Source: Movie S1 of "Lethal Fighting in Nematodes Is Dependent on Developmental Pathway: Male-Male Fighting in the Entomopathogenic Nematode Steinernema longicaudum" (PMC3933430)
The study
The authors rear adult worms in hanging drops of wax moth (Galleria mellonella) haemolymph, place males together in pairs or groups, watch them under a compound microscope, and score their state later. They compare males with different developmental histories and social conditions.

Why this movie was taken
It is an example of direct observation of two adult males together. The view is a single round microscope field in transmitted light, with no fluorescent marker, no labels and no treatment named. The worms are not individually marked. Males have a pair of hardened copulatory spicules at the tail end. Paired males were normally raised alone from infective juveniles; the caption does not say so for this pair. No clock or scale bar is shown, and the real frame interval is not given; many frames in the file are repeats.

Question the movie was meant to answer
How do two males in the same drop behave towards each other, and does the movement of either one change over time?

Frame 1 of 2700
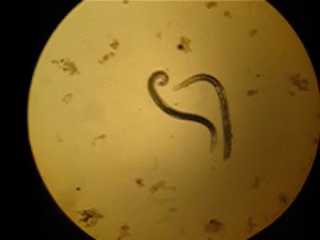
Two adult *Steinernema longicaudum* males share a drop of insect haemolymph, close together but not visibly touching. Each worm is a pressurised tube: longitudinal muscles on the dorsal and ventral sides contract against the internal fluid and elastic cuticle, so the body bends but cannot shorten much. In nematode males generally, extra ventral muscles and sensory papillae at the tail let it curl around a partner, find the vulva and insert the spicules. The same grip could in principle be turned on another male, and the pairing tests whether these two ignore, court or harm each other, and whether either one's movement changes afterwards.

One male holds one end in a tight coil, probably the tail under strong ventral flexion; its opposite end is pale and tapered, as expected for a head where the clear pharynx precedes the dark gut and gonad. The other male is bent in a broad arch, and its pale tapered end, probably the head, points toward its neighbour's coil. Its blunter end lies straight, near the first male's presumed head. Spicules cannot be resolved. Both bodies look full and intact, with no obvious sign of injury, but a single frame cannot show whether either is moving or whether they have already been in contact.

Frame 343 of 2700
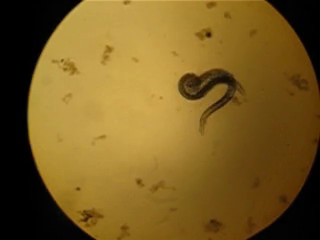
The two males have gone from moving separately to gripping each other, with their tail halves wound into a shared coil. Both were active first. The darker male's head crossed its neighbour's hind half, returned to it, then touched the front half, each time swinging away without holding on. The paler male meanwhile hooked its tail through more than half a turn several times and opened it again, so its hind-body muscles were fully working before the fight. The tail tips met once and parted.

Entwining came later and quickly. The darker male brought its tail inside the arch of its neighbour's tail, the paler tail curled around it, and the darker one curled too, making a double spiral with both pale heads free. It has since tightened into a compact knot, with the bodies pressed together in front of it.

Contact sensed by the cuticle and tail papillae probably triggers strong ventral flexion, the posture males use to hold a female. This could therefore be misdirected mating or an attack using the same motor programme. Both tails took part in closing the coil, though which one grips harder is unclear; spicules are unresolved, and neither male shows visible damage.

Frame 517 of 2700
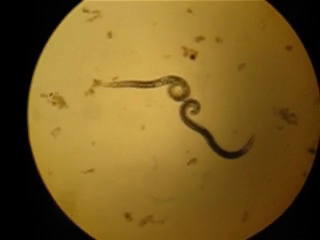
The mutual grip has held, shifted and now come undone: the two males touch, at most, where the outsides of their tail coils meet. Midway they stretched in opposite directions while their tails stayed wound together, so the tail flexion probably resisted the pull of both bodies. They then bunched up again, the shared coil opened into two loops, and the darker male's front half extended away before the tails slipped apart.

Each male still holds its own tail curl after release, which helps with the earlier question of who was wrapping whom: both tails were flexing, so neither was simply a passive partner. The curl probably reflects sustained ventral muscle contraction that outlasts contact.

Both heads kept changing position during the struggle, so neither male was immobilised. The paler male's front half is now nearly straight while the darker one's is bent, but one posture does not show weakness. No wound or leakage is visible, and spicule use remains unresolved, so mating error and fighting both remain possible.

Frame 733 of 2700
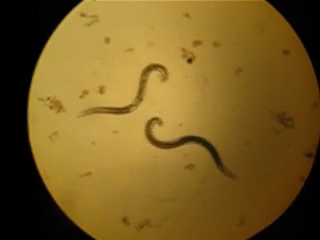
The two males have separated and are both still moving, so the first grapple has disabled neither. The darker male swings its head end from side to side, and the paler male repeatedly re-bends its front half, which requires working body-wall muscle, motor neurons and internal pressure. Neither travels far, probably because bending in fluid gives little traction.

Midway, the paler male's head reached or crossed the darker male's tail tip, then withdrew. No wrapping followed, so a brief touch, if it was one, was not enough to restart the grip.

Both tails stay ventrally flexed without a partner: the paler male's winds from a hook into a full loop and opens again, while the darker male's hook loosens and re-forms. Curling therefore looks partly spontaneous or postural, which weakens my earlier inference that flexed tails at release showed both males had been gripping. No wound or leakage is visible, though delayed harm remains possible.

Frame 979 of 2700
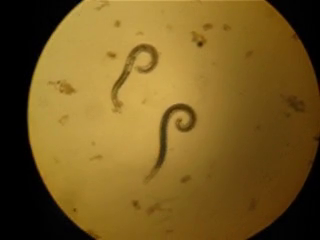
The two males stay apart and keep moving, so neither shows paralysis after the first grapple, and neither re-engages although they lie less than a body length apart. The darker male repeatedly folds its head toward its own tail and opens again, finally swinging its head to the other side. The paler male sweeps its front half through wide bends. Both therefore still alternate dorsal and ventral muscle contraction, on a body held stiff by fluid pressure.

Both tails curl and uncurl in repeated cycles. The darker male's hook winds into a spiral, opens until the tail is almost straight, and winds up again at the end. The paler male's tail closes into a complete loop, relaxes and closes again, so its hind-body muscles still contract strongly. With no partner in contact, this supports curling driven from within, perhaps residual arousal or searching by the tail, rather than a grip.

The paler male has a translucent mid-body patch. Similar clear mottling was present there before the males first touched, so it is more likely a gap between gut and gonad than a wound. Ragged material at its head is probably debris it swept up, because the tip looked clean shortly before.

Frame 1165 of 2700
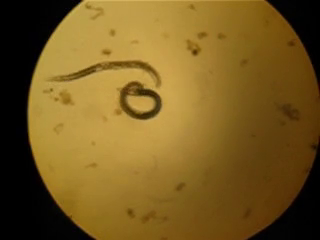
The two males have met again, this time tail to tail, but the contact does not become a second grapple. The darker male first opens and rewinds its tail spiral without a partner, further support for internally driven curling. It then folds into a U and turns so that its tail reaches its neighbour's. The tails lie together while the darker male folds its head back over its own tail, then part; its tail hooks briefly against the other tip and finally draws back into a ring beside it. Tail papillae may have detected the contact, but without a vulva or a secure hold the mating-like sequence probably stalled. Spicule use remains unresolved.

The paler male's tail was a strong hook, at times a closed loop, until the tails met. It then opens to a broad arch and does not close again, although its front half keeps swinging from side to side. Its activity is therefore becoming uneven rather than pausing as a whole. The open arch could be a response to contact, lower arousal or the first sign of a weakening hind body, and is too brief to call paralysis. Its head came away clean, confirming debris; its translucent patch persists without obvious leakage.

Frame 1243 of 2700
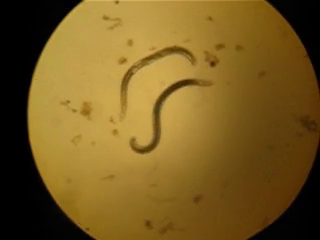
The two males make head-to-tail contact at both ends, then part without gripping. The darker male uncoils from its ring and extends its pale head to its neighbour's tail, holding it there while its own tail spiral loosens. The paler male then swings its head end in, and the darker male's tail reaches the neck region, so the pair briefly form a closed ring. The tail opens to a hook instead of wrapping, and the paler male's front half swings away; the darker male's head leaves last, bending past its neighbour's tail.

The head probably samples the partner with its anterior sense organs, but neither this nor brief tail contact was enough to trigger a hold.

The paler male's front half bends repeatedly in both directions, so the worm as a whole is not weak. Its hind part, however, keeps the same arch of about a quarter turn, although this tail earlier wound through well over half a turn, and it does not curl even while the other male's head rests against it. That could be posture, lower arousal or a local loss of movement behind the translucent patch, which persists without visible leakage.

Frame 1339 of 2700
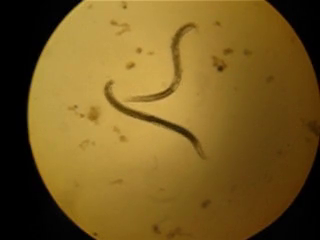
The darker male makes a second, short hold, this time apparently one-sided: its tail wraps the paler male while the paler male's own tail stays free. It first returns its head to its neighbour's tail and keeps it there. When the paler male swings its head in, the darker tail closes around the front half, then its tip shifts to the mid-body, close to the translucent patch. The tail then curls once more close around the paler head before the loop opens and the darker male straightens away, with only its tail hook left.

Tail papillae probably triggered the ventral flexion. Moving the tip along the partner resembles a mating male's search for the vulva; in *C. elegans* tail-ray contact starts such a search (PMC3618225), and in a related *Steinernema* the vulva lies near mid-body (PMC8138953). An attack could look alike. Spicules are unresolved, and the patch predates this contact.

The paler male still bends its front half strongly, so it is not paralysed. Its hind half swings from an arch into a straighter line but keeps its shallow hook; the hold could have pulled it, and the tail shows no curl in reply, so local weakness remains open.

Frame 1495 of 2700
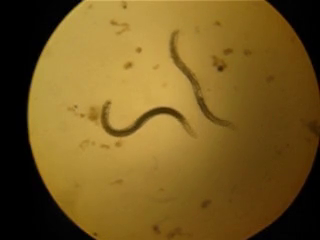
The darker male repeats its loop-and-slide contact, again without a lasting hold. It folds so that its tail loops over the paler male's neck while its own front half crosses the paler head. The tail tip then shifts along to the mid-body near the translucent patch, slips off, and winds into a tight spiral with nothing inside it. It opens, reaches the flank near the patch a second time, and curls again in empty fluid. Tail papillae may trigger the flexion at contact, but the empty spirals fit an internal drive too. Late on, the darker male's head crosses the paler male's head end, and the pair part.

The paler male's front half swings from one side to the other, so its anterior motor circuit and muscles still work in both directions. Its hind half tilts and straightens further but makes no loop, even during these touches, while the darker tail winds and unwinds fully. That contrast strengthens the idea of reduced hind-body activity, although the front half's swings could move the hind half passively, and low arousal remains possible. The patch persists without visible leakage; spicule use is unresolved.

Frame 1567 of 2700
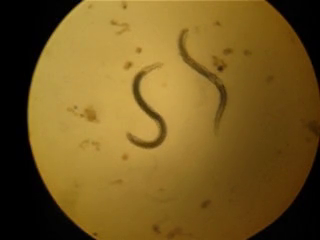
The darker male investigates its neighbour with its head but does not bring its tail across to grip. It straightens, closes into a ring with its head against its own tail, then opens and reaches the paler male's flank just behind the translucent patch. The head stays there through a change of body posture, then swings back toward its own tail. Anterior sense organs probably sample touch or chemical cues during this contact; the choice of site could be chance. The darker tail winds into a tight spiral as the ring opens, before the head arrives, and then loosens to a hook and almost straightens while the head is still in contact. Head contact therefore does not appear to raise tail flexion, and an internal drive explains this curl better.

The paler male still swings its front half widely, bending most sharply around the patch. Its hind half tilts and changes curvature but keeps its shallow hook and makes no loop. This is compatible with reduced hind-body activity, but passive movement and low arousal are not excluded. The patch shows no visible leakage, and this contact offers no evidence of spicule use.

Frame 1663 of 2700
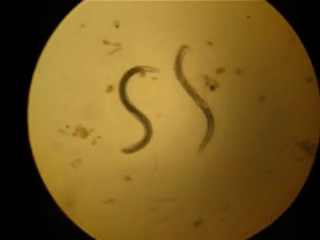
The darker male again samples its neighbour's flank with its head, without gripping, and the contrast between the two males sharpens: the darker one bends along its whole length, while the paler one bends mainly in front of its mid-body patch. The darker male winds its tail into a spiral, opens it, then stretches almost straight so that its head comes to or very near the flank by the patch. It draws back with its tail hooked, reaches the flank behind the patch again, then swings its head away and ends in an S-shape. Ventral and dorsal muscles are therefore still alternating from head to tail, and the partnerless spiral again fits an internally driven curl.

The paler male's front half swings widely outward and back more than once, pivoting around the patch, while its hind half keeps the same shallow hook throughout. Since even these strong swings barely alter the hook, reduced activation of hind-body muscle becomes more plausible. Local injury could explain this, but so could a sustained posture; the patch shows no visible leakage, and its cause is unknown. The late shift of both worms together with the surrounding debris is not locomotion.

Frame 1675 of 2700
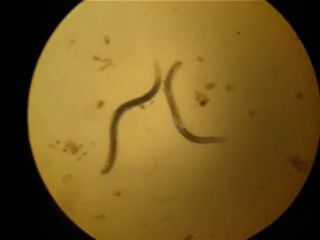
The darker male makes another brief head contact, this time with its neighbour's hind half, and again does not go on to grip. It opens its S-shape and reaches its pale head to the outer side of the paler male's hook. The head then bends away and ends up alongside the hook, pointing toward the tail tip across a narrow gap. Sense organs at the head are probably sampling touch or surface chemicals. The darker tail unbends throughout instead of curling, so touching with the head again brings no tail flexion.

The paler male does not visibly withdraw its hind half. Its front half swings across from one side to the other, turning its S-shape into a C, so muscles on both sides in front of the patch still work. The bend again centres near the patch and the hook keeps its direction, consistent with reduced hind-body activity, though a held posture would look the same. The body outline stays continuous at the patch, with no visible leakage.

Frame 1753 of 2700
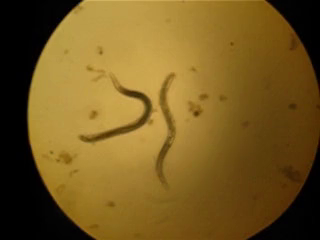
The darker male investigates its neighbour's hind half again and then leaves, without bringing its tail across to grip. Its head first bends away, then arches over to reach the paler male's flank behind the patch. It lingers at or very near that spot, with the tip flexing, probably sampling touch or surface chemicals. The head then swings away, and the front half folds into a U. The darker tail hooks while the head is close, but loosens before the head leaves, so there is still no consistent link between head contact and tail flexion.

The paler male's front half sweeps from one side to the other and partly back, finally bending in its own right near the head. Its anterior muscles and circuits therefore remain active. The hind half shifts slightly and its hook relaxes a little but keeps its direction, with no loop or clear withdrawal when approached. Reduced hind-body activity remains plausible, as does a held posture or low arousal. The patch shows no visible leakage even as the body bends oppositely there.

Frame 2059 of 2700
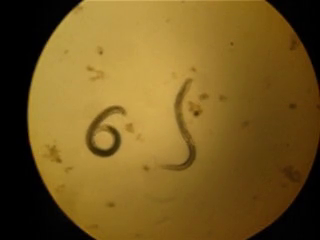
The darker male reaches its neighbour's hind half or patch region with its head at least seven times, withdrawing between touches, then retreats into a ring with its pale head tucked inside, never bringing its tail across. The contacts range along the flank behind the patch, and the last lands on the bend at or beside it, probably sampling touch or surface chemicals. Meanwhile its tail winds and unwinds several times. Late on, a debris fragment lies inside one curl and is left outside once the worm coils up, so contact with an inert object may have helped trigger or prolong flexion; not every partnerless curl need be internally driven.

The paler male's front half sweeps fully from side to side, finally bending sharply in front of the patch, so strength there persists. Its hind half shifts sideways, so it is not simply stuck down, yet it keeps one shallow curve, turning through only about 50 degrees and varying by a few, and never loops or withdraws when touched. Front-half swings could shift it passively, so reduced hind-body activity remains plausible, not proven; a held posture also fits. The patch persists without visible leakage, and nothing here shows spicule use.

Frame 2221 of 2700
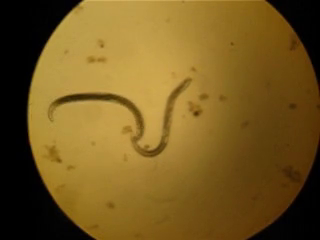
The two males meet again, with the darker male's tail now touching or overlapping the paler male's head, but no closed grip has formed. The darker male first unfolds from its ring and winds its tail into a spiral, then folds its head across that tail and straightens. Its head then swings away from its neighbour, bringing the tail to the near side, where it coils tightly before opening and reaching across. Both spirals close around neither a worm nor debris, so an internal drive again explains curling better than touch alone. The paler male's front half also swings in, so both worms helped make the contact. Tail papillae could now trigger a hold, but mating error and attack still look alike, and spicules are unresolved.

The paler male's front half remains strong, sweeping to both sides and once hooking near the head. Its tail tip, however, stays almost in place, and the hind half only tilts and straightens without looping. That fits reduced hind-body activity, although a held posture or sticking to the substrate could also keep it still. The mid-body patch shows no visible leakage.

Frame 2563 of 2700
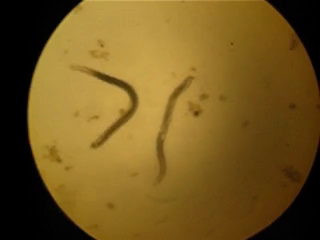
The darker male touches its neighbour with its tail again and again, at the head, the front half and the hind flank, and none of these contacts becomes a hold. The tail first leaves the paler head and spirals on nothing, then opens and lies across the paler front half before slipping off. Its tip next meets the paler head and hooks beside it. After coiling up alone, the darker male straightens its tail, even flexing it slightly against its usual curl, and brings the tip to the hind flank. It withdraws, then returns for a longer contact in which the tip shifts along the flank beside the patch. Later the tail lies against or across the paler head once more before curling away. Moving the tip along the partner resembles a mating male's search, but an attack could look alike. Several spirals close around nothing, or around a debris speck, so an internal drive still fits.

The paler male's front half swings to both sides and finally straightens, so its anterior muscles still work. Its hind half stays at a faint curve of about 35 degrees even while the tail tip moves along it, and its own tip stays in place. Reduced hind-body activity is now the simpler reading, though adhesion may add to it. Leakage and spicule use are not visible.

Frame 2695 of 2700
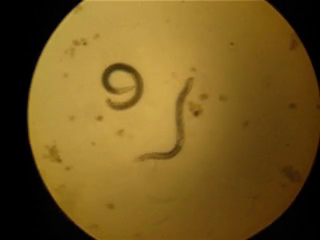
The darker male makes two more tail contacts, one at each half of its neighbour, and neither becomes a hold. Its tail straightens until the tip meets the paler male's inward-swinging neck, then hooks beside it without closing around it. The darker male coils into a ring, spirals its tail close to the flank, then reopens and lays its nearly straight tail on the flank between the patch and tail tip before coiling up alone again. Tail papillae may trigger this flexion, but it again closes on nothing.

The paler male's front half swings to both sides, bending sharply at or just in front of the patch. Its hind half changes only slightly, holding a faint curve of about 30 degrees, and its tip stays nearly in place, even when touched. By the end, neither male is fully paralysed, but the paler one moves almost only with its front half. In another pair from this study a male coiled around its rival's head end, and the rival stopped struggling and kept a fixed, hooked posture, so a lasting loss of movement after a grip is possible here. Sticking alone fits poorly, because the looping was lost while the tail could still shift, but spicule use was never resolved and the cause is not shown.

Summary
Each male is a fluid-pressurised tube bent by opposing dorsal and ventral muscles. Strong ventral tail flexion, normally used to hold a female, can also grip a male. Times are frame numbers because the real interval is unknown.

Both males moved freely at first, and both curled and uncurled their tails; they then wound their tail halves together by frame 343. They strained in opposite directions and had slipped apart by 517. Both still bent actively, and both tails curled without a partner until about 1080. Tail contact between about 1081 and 1131 and reciprocal head–tail contact by 1243 led to no grip. By 1339 the darker male had briefly wrapped the paler one, moving its tail tip along the body, and it repeated a looser version of this soon after.

From 1495 to 2695 the darker male touched its neighbour many times with head or tail but secured no hold, while still bending and coiling along its whole length. The paler male kept swinging its front half through its full range, but its hind half no longer looped and slowly flattened. Tail papillae probably trigger gripping, though partnerless curls suggest internal drive too.

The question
The males interact repeatedly rather than ignoring each other: they grip mutually (closing near 261–281, released by about 510), then the darker male makes short one-sided loops (1296–1376) and many contacts without gripping. Whether this is fighting or misdirected mating is not settled by this movie alone, because spicules are never resolved and no wound or leakage is visible.

Movement does change in one male, and only in its hind half. The paler hind body turned through more than 200 degrees, at times a closed loop, both before the grapple and up to about 1076. From about 1085 it stayed near 90 degrees, by 1400–1760 near 60, and by the end near 30, hardly varying, with the tail tip fixed from about 2060. The front half swept as widely at the end as at the start. This is a lasting, local loss of activity rather than a pause. It begins well after the first grip ended, around the second tail contact, so injury from the grip is likely but not shown. Neither male becomes fully paralysed or visibly dies.

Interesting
First, the part of the paler male that stops working is the half that was wound into the grapple. In another pair from this study the rival was gripped at the head end, stopped struggling during the hold and kept a fixed posture. Local nerve or muscle damage would fit both; I am confident of the pattern, unsure of the cause. Sticking alone fits poorly, because looping stopped while the tail could still shift, and a strongly held curl would not flatten. Tracking curvature along isolated and paired males, then touching each tail and staining for damaged cells, would test it.

Second, a translucent patch lies near the boundary between moving and quiet body. It was already visible before the males first touched, so it is probably a gut–gonad gap and not a wound from this fight. High-resolution imaging before and after contact, with a dye that enters broken cuticle, would show whether any smaller wound exists.

Third, the darker tail often coils around nothing, sometimes beside debris, and its curls do not follow head contact. This suggests internally driven arousal plus touch sensitivity of the tail. I am confident of the curling, less so of its drive. Comparing solitary males in clean drops with males given beads or female-conditioned fluid, and ablating tail sensory neurons, would test this.

